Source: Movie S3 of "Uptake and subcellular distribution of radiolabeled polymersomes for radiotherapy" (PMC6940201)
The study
The authors add polymersomes (hollow nano-carriers made of block copolymers, meant to carry alpha-emitting radionuclides to tumours) to cultured cells, and use several kinds of microscopy to study how cells handle them and where the particles are located.

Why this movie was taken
It is part of the short-interval live imaging of cells given polymersomes. The cells are PNT2C2, a human prostate epithelial line, stably expressing CAAX-GFP (green), a marker of the plasma membrane; the paper does not restate the line for this particular movie, but the text around it and the green cell outlines fit. Polymersomes, about 80 nm across, are labelled with the lipophilic dye PKH26 (red). They carry no stated radionuclide here. Single panel, high-speed spinning disk confocal microscopy. The printed clock runs from 0 to 149 s over 300 frames, about 0.5 s apart; the time between adding the particles and the first frame is not given for this movie. Scale bar 10 µm.

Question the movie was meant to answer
What do the polymersomes do over seconds to minutes, and where are they relative to the cell membrane?

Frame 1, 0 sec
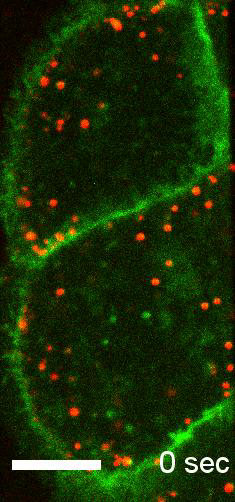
Two neighbouring prostate epithelial cells meet along a shared border, and parts of other cells may lie at the edges of the field. CAAX-GFP carries a lipid anchor that holds it on the inner face of the plasma membrane, so it outlines each cell and can follow membrane that buds inward. Cells generally take up 80 nm particles by endocytosis, enclosing them in vesicles that motors carry along microtubules and that fuse into larger endosomes and lysosomes. The movie asks whether PKH26-labelled polymersomes stay at the surface or move inside, and how they travel over seconds.

Uptake already appears well advanced: many PKH26 spots lie inside the outlines, well away from the membrane, and few are seen in the cell-free space. Spots crowd near the cell edges and at one end of the shared border, where some overlap CAAX-GFP; these could be bound outside, budding in, or just beneath the membrane. Most spots are about 0.4 to 0.9 µm wide, well above 80 nm, but size does not identify them: PKH26 spots lying outside cells in a companion movie look just as wide. They are probably endosomes, judging by their position, though particle clumps and blur could give the same size. The sparse centre of the upper cell may be its nucleus. Faint GFP spots without PKH26 in the lower cell are probably internal membranes lacking cargo. A single still cannot show movement, and one optical section cannot fully exclude particles on the upper or lower surface.

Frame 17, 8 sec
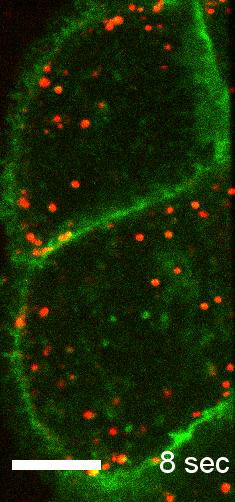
The cells move the PKH26-labelled polymersomes unevenly, with a few spots making fast runs while most stay put, which supports cargo held in endosomes rather than drifting free. In the upper cell, a spot beside the shared border travels about 4 µm inward in the first 4 s, near 1 µm/s, then slips back slightly. In the lower cell, another creeps for 6 s, then jumps nearly 2 µm toward the outer edge in under 2 s. Such speed, pausing and two-way travel fit motors, probably dynein and kinesin, on microtubules, though microtubules are not labelled.

Other spots hold within a fraction of a micron, as do the GFP-only spots, perhaps tethered or awaiting a motor. At the shared border, two spots draw from about 1.6 to 0.8 µm apart and overlap CAAX-GFP more strongly. They may be docking endosomes, but they remain distinguishable, so fusion is not shown. The cell outlines barely change, so cell movement cannot explain these runs.

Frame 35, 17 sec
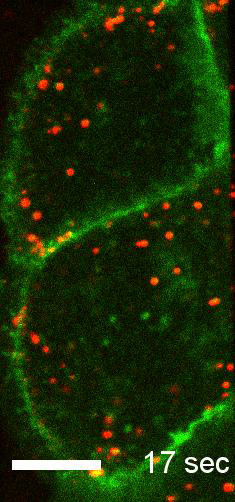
The cells keep transporting their PKH26-labelled cargo in separate bouts. In the lower cell, an endosome near the outer edge runs about 2 µm along the edge in the first 1.5 s, then slows to a creep. Another moves steadily inward at about 0.3 µm/s, then stops beside a GFP-only spot that has not moved. This slow, directed movement differs from the fast run, perhaps because opposing motors share the cargo or actin gets in the way. In the upper cell, one spot stops after about 1.5 µm inward, while a neighbour later goes 2 µm outward, so transport is not uniformly toward the cell centre.

Deeper in the lower cell, two spots initially 1.6 µm apart stay put until about 12 s, then draw together and by 15 s appear as one elongated body. This could be docking or early endosome fusion, though overlap is not excluded. By contrast, the pair at the shared border is clearly two spots again, about 1 µm apart, which weakens the earlier docking idea there.

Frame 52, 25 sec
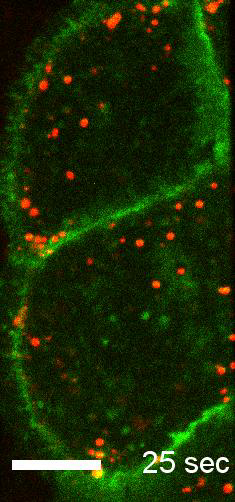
The lower cell sends cargo along independent paths beneath the shared border. A small PKH26 spot leaves the neighbourhood of the membrane and runs about 3.6 µm by 21 s, near 0.9 µm/s, then stops just under 2 µm from a larger endosome without touching it. That larger one looks elongated only at 17 s, as it shifts some 0.8 µm within a second, and is otherwise round, so this is a quick jump rather than two endosomes parting. By contrast, the pair seen joining earlier, deeper in the cell, stays together as one elongated body that turns repeatedly while creeping about 1.7 µm over 8 s. It is probably two endosomes tethered and carried together; fusion remains possible.

Just inside the border, a spot holds still until about 21 s, then runs some 1.4 µm parallel to the membrane, so cargo near CAAX-GFP is not necessarily bound to it. The GFP-only spots deeper in the cell barely move, which excludes general cytoplasmic flow there.

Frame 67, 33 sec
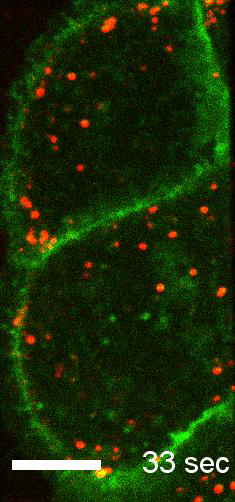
The lower cell keeps driving selected endosomes along its margins, so cargo beside CAAX-GFP can be mobile rather than fixed to the membrane. Just under the shared border, a PKH26 spot edges toward the membrane until about 28 s, then travels nearly 3 µm alongside it by 33 s, at about 0.6 µm/s and still moving. At the cell's far end, another holds until about 28 s, runs nearly 2 µm toward the outer edge in some 2 s, and stops. Microtubules skirting the cortex are probable tracks, though short-range actin transport is possible.

In the upper cell, an endosome advances about 1.5 µm inward in two steps, then pauses. Nearby, a small spot beside a larger one becomes indistinguishable from it, then reappears about 1 µm away: a brief contact or overlap rather than lasting fusion. The elongated body at the lower cell's far side, by contrast, turns but stays joined, as a tethered pair would. GFP-only spots again barely move.

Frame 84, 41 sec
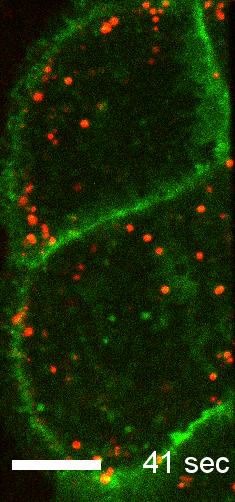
Beneath the shared border, the lower cell moves neighbouring endosomes in different directions at once, as separate motor-driven cargoes would move and a common drift would not. A PKH26 spot beside CAAX-GFP, probably the earlier border runner, peels away and travels just over 2 µm in about 3 s, then slows. So it was not fixed to the membrane there. It passes about 1 µm from a dimmer spot without joining it.

Deeper in, one endosome holds until about 36 s, then moves 1.5 µm toward the border in about 2 s, perhaps when a motor engages. Two others close from 3.6 to about 1.3 µm by 40 s, then part to 2 µm, so approach need not lead to fusion. Near the end, another spot enters at the field's edge and runs nearly 3 µm at about 1 µm/s to the corner where membranes meet. This could be recycling traffic, but no release is seen. GFP-only spots stay put.

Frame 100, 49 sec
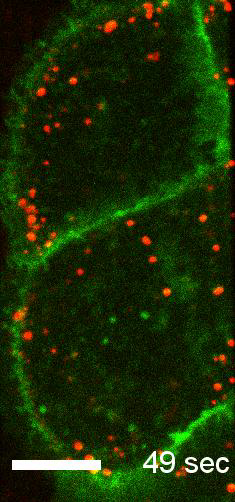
The upper cell lets crowded endosomes touch and part again. Near the shared border's free end, an elongated PKH26 body divides within about 2 s: one spot heads into the cluster along the outer edge, the other stays near CAAX-GFP. Further in, two small spots form one elongated body from about 45 to 48 s, then sit just over 1 µm apart, which again favours brief contact or overlap over lasting fusion.

Cargo probably also moves vertically. One central spot sharpens by 43 s, then fades with little lateral travel, while another appears near the outer edge at 45 s. In the lower cell, an endosome creeps nearly 2 µm in 8 s, while GFP-only spots stay put.

Near the membrane corner, the upper cell's CAAX-GFP-rich band has enclosed a broad GFP-poor bay, open to the cytoplasm, since the start. The base of this bay now narrows into a rounded pocket about 1 µm wide. The pocket is no darker than the adjoining cytoplasm, so it may be cytoplasm caught between membrane folds, or a forming vacuole; no PKH26 is evident inside, so it is not evidence of polymersome entry.

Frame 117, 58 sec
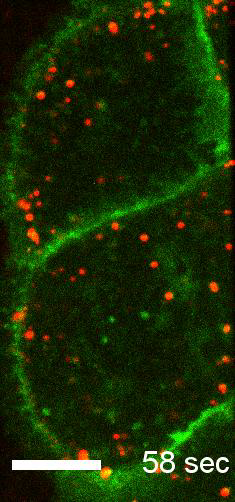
The lower cell keeps switching individual endosomes between rest and transport, with neighbours starting and stopping at different moments. The longest run is by a dimming PKH26 spot that travels just over 4 µm from below the shared border toward the outer edge by about 55 s, sinking or rising out of focus as it goes. Another moves about 1.5 µm inward by 51 s, pauses for several seconds, then goes nearly 1 µm further. A third waits beside the shared border until about 52 s, then travels 1.5 µm alongside CAAX-GFP at roughly 0.4 µm/s. Intermittent motor engagement probably explains this, since the GFP-only spots stay put.

Contacts have different fates. The lower cell's elongated body turns through most of a right angle yet stays joined, supporting a tethered pair. In the upper cell, an elongated body stretches and by 58 s is two spots about 2 µm apart, as if pulled by separate motors. At the far junction, two spots converge by 56 s and look like one, but fusion is unproven.

At the shared border's free end, PKH26 withdraws from CAAX-GFP into the nearby cluster, so at least some overlap there was temporary. The GFP-poor gap persists, still without evident PKH26.

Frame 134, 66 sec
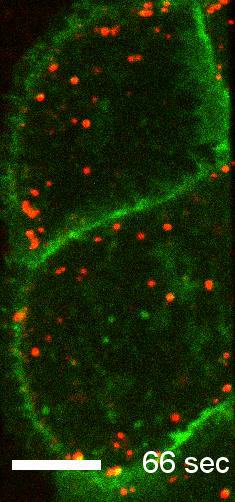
The lower cell keeps carrying its endosomes in bouts that start and stop independently. Along the outer edge, a PKH26 spot travels about 1.2 µm away from the shared border by 62 s, rests for roughly 3 s, then moves again. Deeper in, another creeps until about 61 s, then speeds up, ending about 2 µm farther from the border, while the GFP-only spots hold still. Intermittent motor engagement explains this better than local flow.

In the upper cell, what looked like one large spot near the outer edge becomes two about 1 µm apart by 61 s and stays that way, and a second body farther in lengthens and resolves into two near 66 s. These could be tethered endosomes parting, overlapping ones turning into view, or fission; the images do not distinguish them.

Transport also probably has a vertical component: a dim spot near the lower cell's far border sharpens almost in place, and one in the upper cell sharpens while shifting nearly 2 µm outward. The GFP-poor gap persists without evident PKH26.

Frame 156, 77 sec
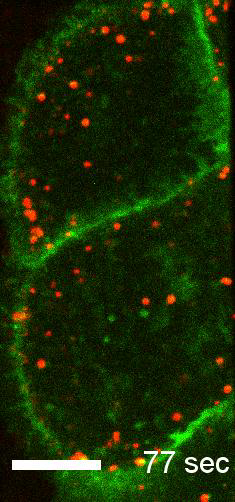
The upper cell now brings PKH26 cargo to the shared border. One spot appears just inside the border by 68 s; by 72 s a spot overlaps CAAX-GFP and stays there for about 5 s. Another leaves the nearby cluster and travels about 1.4 µm, reaching the membrane by 77 s. These endosomes may be tethering beneath the cortex or recycling, but no release is seen.

The lower cell reverses a larger endosome along its outer edge: it runs about 3 µm away from the shared border by 74 s, fastest after 72 s, then returns nearly 2 µm. Opposing motors would explain this better than flow, since the GFP-only spots hold still.

Contacts continue to break. Below the border an elongated body parts by 70 s, and one partner travels over 3 µm toward the outer edge. At the far junction one bright body becomes two, about 3 µm apart by 77 s; if this is the pair that converged earlier, full fusion is unlikely.

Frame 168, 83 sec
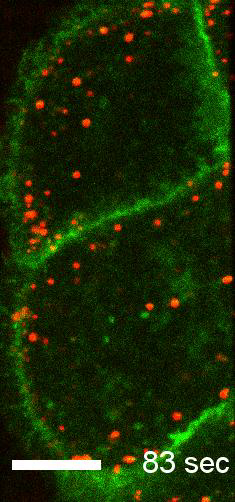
The lower cell runs cargo in opposite directions along the same margin, which argues against flow and for separate motors. The large endosome that reversed earlier pauses, then travels about 3 µm further toward the shared border, fastest near 79–80 s at over 1 µm/s. Nearby, a dimmer PKH26 spot creeps about 1 µm the other way, until they lie some 1.5 µm apart without joining. A third, small spot runs about 3.5 µm outward by 81 s, then slows beside the cluster where PKH26 overlaps CAAX-GFP. Docking there is possible, but no release is seen. The GFP-only spots again stay put.

In the upper cell, a central endosome moves nearly 2 µm toward the outer edge, mostly before 80 s. At the shared border's free end, one spot keeps overlapping CAAX-GFP throughout, consistent with tethering or cortical confinement. At the border's far end, a clustered body loosens and one spot moves over 1 µm along the lower cell's side, so that grouping too was not lasting fusion.

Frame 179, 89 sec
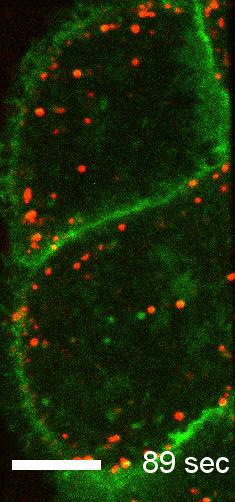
The lower cell now reverses a single endosome along nearly the same path, which suggests one microtubule and opposing motors on one cargo. Just below the shared border, a PKH26 spot moves about 1.6 µm toward the membrane by 85 s, stops roughly 1 µm short of a neighbour without clearly joining it, then retreats to near its starting point by 88–89 s. The neighbour then moves about 1 µm after it. The GFP-only spots shift little, so flow is an unlikely cause.

Beside the membrane corner, another lower-cell endosome runs about 2 µm just beneath the shared border from 84 to 87 s, at roughly 0.6 µm/s, and meets a dimmer spot that was resting against CAAX-GFP. The two then look like one brighter body, so cortical transport brought the cargo there; docking is likely and fusion unproven.

Along the upper cell's outer edge, two endosomes draw together from about 1.7 µm and form one elongated body by 88 s. Earlier pairs often separated again, so this too is contact or docking until it proves lasting. At the border's free end, one spot still overlaps CAAX-GFP, consistent with tethering. The rounded GFP-poor gap near the membrane corner is still clear, again without evident PKH26 inside.

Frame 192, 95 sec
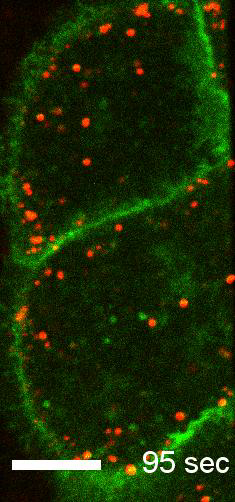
The lower cell reverses another endosome, again pointing to opposing motors rather than flow. Near the outer edge, a large PKH26 spot moves nearly 1 µm away from the shared border by about 92 s, pauses, then returns about 1.6 µm by 95 s, passing close beside a smaller spot that shifts much less. Below the border, another endosome runs about 2 µm toward the outer edge, mostly before 92 s, then nearly stops.

Proximity still does not guarantee joining. The two spots that met beneath the shared border separate again by about 90 s, so their meeting was brief contact; a further spot then comes about 1.5 µm along the border to touch one of them by 95 s. Deeper in, a PKH26 endosome creeps about 1.4 µm past a stationary GFP-only spot, coming within 1 µm, yet the two signals stay distinct, so no cargo transfer is evident. Two spots below the border become one body by 92 s, while an elongated body near the cell's far end resolves into two by about 93 s. The upper cell's recently joined pair still touches but looks like two lobes, favouring docking over fusion. The rounded GFP-poor pocket at the membrane corner persists, so it is not a passing flicker.

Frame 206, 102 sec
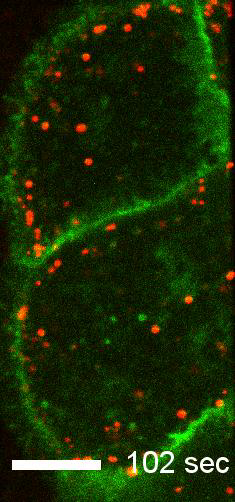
The upper cell lets two endosome contacts part, so joined outlines still do not mean fusion. Along its outer edge, the two-lobed PKH26 body stretches from about 98 s and ends as two spots roughly 1.5 µm apart, which settles that earlier pair as docking or overlap. Deeper in, an apparently single spot resolves into two by 101 s and they separate by over 1 µm within the next second or so; fission, or an overlapping pair parting, would look alike. Nearby, another endosome waits until about 98 s, then moves 1.5 µm, mostly in 2 s, like a cargo whose motors have just engaged.

In the lower cell, two spots below the border's free end draw into contact by about 98 s and still touch. The endosome that had passed a GFP-only spot creeps further away while that spot stays put, so no merger occurred. A dim spot deep in the cell travels about 2.5 µm from 99 to 102 s and brightens as it goes, so it probably moves obliquely into focus rather than rising in place. One spot at the border's free end still overlaps CAAX-GFP, consistent with tethering.

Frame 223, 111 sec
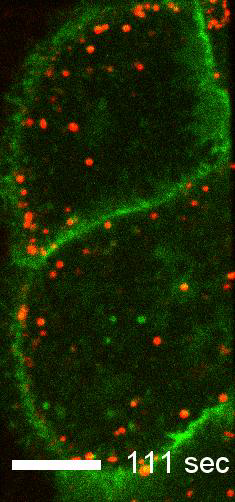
The lower cell pulls two deep endosomes in opposite directions at once, which argues again for separate motors over flow: one PKH26 spot creeps about 1.5 µm toward the shared border while its neighbour moves about 1.3 µm away, and the GFP-only spots stay put. These gradual shifts, under 0.2 µm/s, contrast with the earlier fast runs and may reflect opposing motors on the same cargo or confinement.

The touching pair below the border's free end separates slightly, closes into one elongated body near 105 s, and is two spots about 1.3 µm apart by 107 s. They stay apart, favouring transient contact or overlap over fusion.

At the free end in the upper cell, one spot leaves the cluster by 108 s and settles against CAAX-GFP, beside the spot already held there. This is probably cortical docking or tethering, with no release seen. Deeper in that cell, a large endosome creeps nearly 1 µm toward the outer edge while another barely moves. The dim spot deep in the lower cell becomes sharper, supporting its rise or descent into focus.

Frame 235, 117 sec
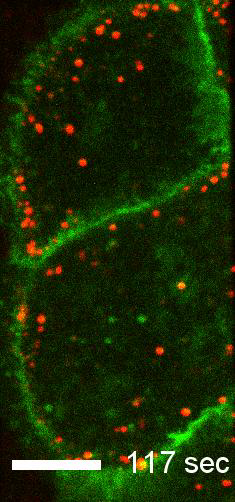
The upper cell starts several PKH26-labelled endosomes at different moments. Near its outer margin, one moves about 1.2 µm inward, mostly by 114 s. A second waits until about 113 s, then travels steadily for 2 µm toward the shared border. A third stays until about 114 s and then goes about 1.7 µm deeper. A fourth speeds up only near the end, covering about 2 µm along the outer edge. Their paths share a drift toward the border but diverge sideways, and a neighbouring large endosome hardly moves, so separate motor engagement fits better than bulk flow.

In the lower cell, the pair below the border's free end draws back into contact by about 115 s, then sits about 1 µm apart. I had read their parting as transient contact; repeated rejoining now favours a loose tether or shared track, still without fusion. At the border's far end, PKH26 spots gather into a row just beneath CAAX-GFP, probably by transport along the cortex and from beyond the field. GFP-only spots stay put.

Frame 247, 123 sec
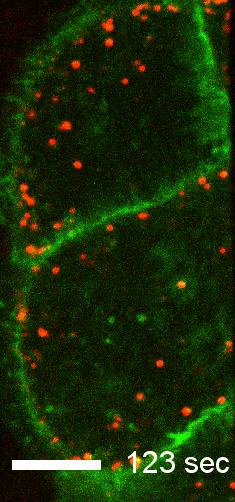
The upper cell sends one PKH26-labelled endosome out and back, the fastest reversal yet. From the outer margin it runs about 3 µm toward the shared border by 119 s, at roughly 1.5 µm/s and stretched along its path midway, then returns more slowly, over 2 µm back and inward. It dims on the way and sharpens by 123 s, so it probably also moved vertically. Opposing motors explain this best, as the endosome nearest it inward barely moves.

In the lower cell, a deep endosome creeps steadily 1.4 µm away from the border. By contrast, a large one near the outer edge waits until about 121 s, meets a smaller spot, and the combined body lies 1.5 µm farther along by 123 s; fusion is unproven. The pair below the free end now sits over 2 µm apart, which weakens my tether reading. One stationary deep spot overlaps GFP signal. This could be membrane derived from the cell surface, but bright PKH26 spots far from the membrane generally show some GFP signal, so dye bleed-through is an alternative. At the membrane corner, a second GFP-poor pocket is now ringed by CAAX-GFP beside the first.

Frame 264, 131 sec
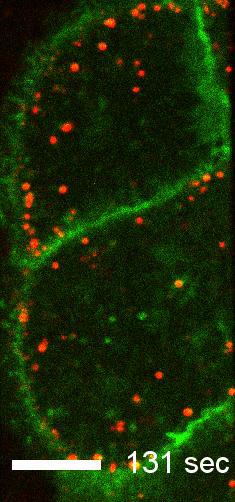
The upper cell makes its longest delivery yet, carrying one PKH26-labelled endosome about 5 µm inward from near its outer margin on a curving path. It moves at nearly 1 µm/s at first and slows toward the end. From about 127 s a neighbour goes some 2 µm the other way, so motors acting on each cargo fit better than flow. A third endosome travels about 3 µm toward the crowded end of the shared border and nearly stops by 130 s; a margin pair turns upright while still joined, as if tethered.

In the lower cell, an endosome beneath the border barely moves until about 127 s, then runs nearly 3 µm toward the free end, mostly in the last second or so. A deep endosome only creeps away from the border, while GFP-only spots and the spot overlapping CAAX-GFP hold still.

At the free end, the cluster loosens into separate spots with less CAAX-GFP overlap, suggesting temporary cortical contact there. Nearby, a fading spot gives way to a sharper pair against the membrane, probably through vertical movement.

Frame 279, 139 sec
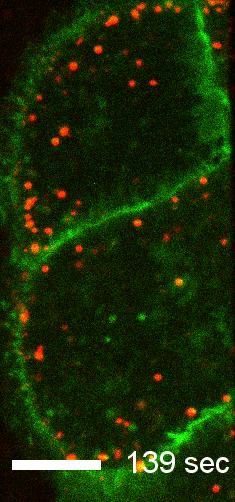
The upper cell shifts PKH26 cargo between membrane-side groups. Near the shared border's free end, a compact body leaves CAAX-GFP and lengthens toward the outer margin. By 136 s it forms a strand nearly 3 µm long that reaches the cluster there, and by 138 s it has resolved into that cluster and a separate spot. This could be an endosomal tubule pulled by motors and then cut, or several endosomes in a row; their membranes are not resolved.

Further in, an endosome runs nearly 2 µm toward the border by 134 s, then retraces most of that by 136 s while its larger neighbour moves far less. Two central endosomes move apart sideways while the one beside them stays put, again favouring separate motors.

In the lower cell, the row at the border's far end thins, and one spot, probably from it, lies over 3 µm inside by 139 s. GFP-only spots and the deep GFP-overlapping endosome remain still. At the membrane corner, two GFP-poor pockets, each about 1 µm wide, now stand side by side with thin CAAX-GFP walls between them. Membrane folds or vacuoles would both fit, and no PKH26 is evident inside.

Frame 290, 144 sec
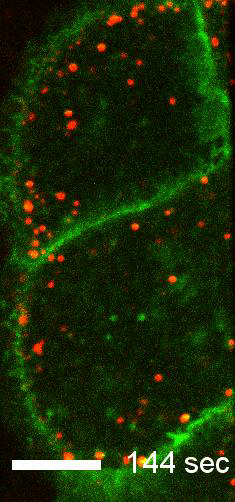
The upper cell carries one PKH26-labelled endosome past another. A smaller spot closes on its larger neighbour, the two look like one body by 141 s, then the smaller emerges on the other side, having travelled about 3.5 µm against roughly 1 µm for the larger. If size identifies them correctly, this was passing or brief contact, not fusion. A central endosome goes over 1 µm in the first second, pauses until about 142 s, then turns toward the shared border, perhaps by switching tracks, while its neighbour stays put. At the outer margin, the lengthened body breaks up, then by 144 s includes one large round spot. This is a fusion candidate, although earlier contacts often parted.

In the lower cell, three endosomes near the border's free end move on different courses. One runs about 2 µm toward the free end, mostly by 141 s; a second shifts about 1.3 µm to lie roughly 1 µm from it; and a dimmer, streaked one travels nearly 4 µm toward the outer edge, sharpening as it goes. Further along, one peels about 1.5 µm from CAAX-GFP. The deep GFP-overlapping endosome, recently still, creeps nearly 1 µm, so it is not permanently anchored; GFP-only spots hold still.

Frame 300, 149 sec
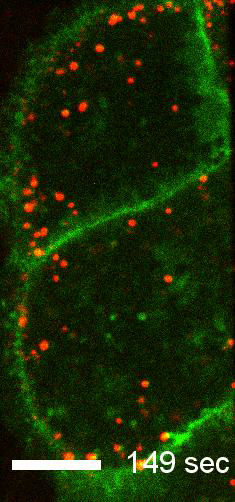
The lower cell moves PKH26-labelled cargo along its membrane without letting go of it. One endosome at the far border slides about 3 µm beside the bright CAAX-GFP ridge, in an early and a late burst, and still overlaps CAAX-GFP. Its GFP signal is strong as it slides there while PKH26 stays bright, probably because it lies against the membrane, though shared membrane cannot be excluded. Motors on cortical tracks probably carry it. The deep endosome creeps 1.6 µm further from the shared border while GFP-only spots hold still. Along the outer edge, an irregular body resolves into one large endosome and smaller spots by about 147 s, so it was probably a cluster.

In the upper cell, the larger of two adjacent central endosomes moves about 2.5 µm past its smaller neighbour, about half of it in the last 1.5 s. Another, dim at first, travels about 2.5 µm away from the shared border into the cell's sparse centre and sharpens from about 148 s, so it probably moves both sideways and vertically. The fusion candidate persists, but a separate spot now lies nearby, so fusion remains unproven.

As the movie ends, both cells hold most cargo inside and keep redistributing it, with no release seen.

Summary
These prostate epithelial cells hold PKH26-labelled polymersomes mostly inside, probably in endosomes moved by opposing motors along microtubules, though neither compartments nor tracks are labelled. Uptake was already advanced at 0 s. Throughout, individual endosomes rested, ran and reversed while neighbours stayed put, which argues against bulk flow. Examples are an inward run near 1 µm/s in the first 4 s, a reversal along the lower cell's margin at 72–77 s, an out-and-back run at about 1.5 µm/s by 119 s, and a 5 µm inward delivery by 131 s. Purified dynein and kinesin on artificial vesicles give the same runs, pauses and reversals (PMC10662051). Many endosomes met and parted (joined by 88 s, apart by 102 s); one lower-cell pair that joined at about 15 s was still a single turning body near 89 s, but fusion was not proven. Cargo also visited and left the CAAX-GFP membrane, notably at the shared border's free end. The cell outlines barely changed. My early reading of the upper cell's sparse centre as nucleus is weaker now: endosomes lie in it by 149 s, unless they pass above or below the nucleus.

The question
The movie answers partly. Over seconds to minutes, polymersome-bearing compartments alternate between pauses and directed, independent runs of several microns. Most lie inside the CAAX-GFP outlines at 0, 41, 83, 117 and 149 s, often gathered near margins and the border's free end, so location is fairly clear. Overlap with CAAX-GFP is often temporary: one spot peels off by 41 s, and another slides along the membrane by 149 s. Such overlap cannot separate surface binding, budding and cargo just beneath the membrane. Bright PKH26 spots far from the membrane also show some GFP signal, so bleed-through may add to apparent overlap. I saw no clear entry or release. PKH26 reports the dye, which can form non-specific particles in vesicle labelling (PMC12087298), so intact polymersomes are assumed. Single 80 nm particles and small clumps cannot be told apart by size.

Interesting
First, GFP-only spots in the lower cell stay within about 0.8 µm of their starting points for 149 s while PKH26 endosomes run nearby. They may be a separate, anchored membrane pool. I am confident of the stillness, not the identity. Rab, LAMP1 and Golgi markers would identify them, and nocodazole would test whether the runs need microtubules.

Second, endosomes repeatedly touch and part, as at 45–49 s and 95–102 s, yet the pair joined at 15 s stays together for over 70 s. Brief contacts might exchange cargo, or simply overlap in projection. Parting is well supported; exchange is a guess. Cells loaded with two polymersome colours in sequence and imaged rapidly in 3D would show mixing; a non-exchanging label on the polymer would rule out PKH26 transfer.

Third, a GFP-poor bay beside the membrane corner of the upper cell, present from the start, narrows into a rounded pocket by about 49 s that persists, and a second pocket is ringed by CAAX-GFP by about 120 s. Neither shows PKH26. They could be cytoplasm between membrane folds or fluid-filled vacuoles; my confidence in either is low. Fluid-phase dextran, EIPA and fast z-stacks would distinguish these.

